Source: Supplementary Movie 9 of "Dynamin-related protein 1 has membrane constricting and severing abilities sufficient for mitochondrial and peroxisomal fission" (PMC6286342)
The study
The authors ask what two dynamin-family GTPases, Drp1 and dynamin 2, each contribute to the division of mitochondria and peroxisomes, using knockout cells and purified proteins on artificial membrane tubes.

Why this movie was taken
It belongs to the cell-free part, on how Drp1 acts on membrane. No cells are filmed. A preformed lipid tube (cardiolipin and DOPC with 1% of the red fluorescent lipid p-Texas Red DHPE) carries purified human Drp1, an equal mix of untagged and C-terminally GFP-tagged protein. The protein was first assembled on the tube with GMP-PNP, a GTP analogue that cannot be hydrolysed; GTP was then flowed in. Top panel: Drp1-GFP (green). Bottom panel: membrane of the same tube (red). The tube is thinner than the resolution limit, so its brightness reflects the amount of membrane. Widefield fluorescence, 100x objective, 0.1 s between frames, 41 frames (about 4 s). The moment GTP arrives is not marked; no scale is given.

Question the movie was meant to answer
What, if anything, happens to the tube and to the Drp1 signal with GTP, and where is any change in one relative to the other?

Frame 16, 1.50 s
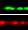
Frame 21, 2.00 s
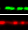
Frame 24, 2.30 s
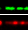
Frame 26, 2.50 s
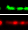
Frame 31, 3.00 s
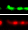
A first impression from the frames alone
Tube severed at, or just inside, the edge of a Drp1 scaffold, with Drp1 the only fission protein present. Seen: lipid is continuous across the junction at 2.20 s. By 2.30 s there is a lipid-free gap that stays open to the end, and the coated end later swings freely. The remaining faint lipid ends about where the Drp1-GFP begins. Background: only Drp1 was added, so dynamin 2 is not required for this event. Inference: the steep change in tube width and the curvature strain at the coat edge make it the likely weak point, with hydrolysis the probable driver. One event with unmarked GTP arrival and no light control does not prove the cause.

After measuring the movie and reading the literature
Drp1 cuts tube at coat edge: already reported
In the one event filmed here, a thin lipid tube partly wrapped by the protein Drp1 snaps within one 0.1-second frame at about the point where the wrapping ends, leaving the wrapped piece whole, which is what the source paper already says and draws for this movie.

What cannot be tested comes first. This is one event. There is no film without GTP, without protein, with hydrolysis-dead Drp1 or with untagged protein, so the movie cannot show the cause of the cut or why it lies where it does.

The cut itself is real. For 2.2 s the membrane is unbroken from the bright bare segment on the left into the dim tube under the long Drp1 coat. Junction lipid is steady (3017 +/- 44), dips in frame 23 (2751), drops to 392 in frame 24 and stays there; the emptiest part of the gap is at background while the coated stub reads about 113. The bare stub springs back, and from frame 26 the coated stub swings off axis with its Drp1 attached. The lipid ends within about 0.2 px of the Drp1 edge, well below the optical spot, so 'at' and 'just inside' the edge cannot be told apart.

Some measurements go against a clean edge cut. Weak green appears on the left stub after the break and then fades; a small Drp1 piece may have gone with it. Coat green falls by over a quarter across the movie. Lipid dims by 13-23% in the left part of the coat but by 1-6% in its right part and not at all under the next scaffold, so gradual GTP-driven constriction is only suggested.

Position varies. Of the two two-colour movies, one cuts at the edge and the other, Movie 10, in the middle of a coat; the authors chose one for each class. Their own count is 26 of 35 intact and 9 of 35 split. So the edge is a bias, not a rule. Tubes sever in Movies 6, 7 and 8 too, but those show no Drp1.

Hydrolysis as driver rests on the paper's mutants: K38A cuts about 10% of tubes against nearly all for wild type, and membrane-binding and assembly mutants cut none. K38A is not zero, and its cuts were not mapped to edges. Strain at the width step remains untested.

Nothing is new. The movie's legend calls it fission at the edge of the scaffold, Fig. 7c draws and plots it, the text counts it, and Drp1 sufficiency is the title claim. The 2012 dynamin-edge paper could not be opened. A minor slip: the counts give 0.74 and 0.26, the figure prints 0.77 and 0.23. The one leftover, green changing up to a frame before red in 2 of 2 movies, is most simply a channel timing offset.

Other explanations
1) Cut just inside the coat, with a short Drp1 end lost. For: left-stub green rises 119 to 230 after the cut. Against: it lies at the frame edge, may be another scaffold or shifted halo, and falls to 137 later. Not excluded below the optical spot; 0.3. 
2) Light-induced or tension rupture. For: no illumination or no-GTP film; 1 event; some cutting with K38A. Against: no cutting with membrane-binding and assembly mutants in Fig. 6c; scavenger used 'when necessary', not stated for this film. 0.1. 
3) Thin unresolved lipid thread. Against: gap at background, lasting retraction, free swinging end. 0.02. 
4) Focus change, splice or display artefact. Against: the rest of the tube stays put, no repeated frames. Below 0.01.

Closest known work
Nearest opened: PMC6286342 (source): same event, same claim, with counts; nothing is left as new. 
Opened as passages only: PMC11920102, Drp1 severing of cardiolipin tubes and its timing with diacylglycerol, no cut position in what I read; PMC13534707, Vps1 fission of tubes, no coat-edge position found; PMC7479153, GFP tag alters Drp1 assembly and GTPase, and earlier untagged Drp1 constricted without fission, which counts against a broad 'Drp1 is enough'. 
Not openable: PMC4290832, Morlot 2012, 'Membrane shape at the edge of the dynamin helix sets location and duration of the fission reaction', by title the same edge idea for dynamin; PMC9271209, 'Is Drp1 sufficient to catalyze membrane fission?'.

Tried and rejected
Drp1 edge retreat before the cut: rejected, scaffold 2's edge shifts equally. Uniform bleaching as the cause of dimming under the coat: not sufficient alone, scaffold 2 does not dim; but the dimming is uneven within the coat, so constriction is not proved either. Residual thread: none above background. Duplicate frames: none. Placing the Movie 8 cut: undecided. Drp1 leading lipid by one frame: probably a channel timing offset. Could not be tested: GMP-PNP only, light alone, hydrolysis-dead Drp1 with edge mapping, untagged Drp1.

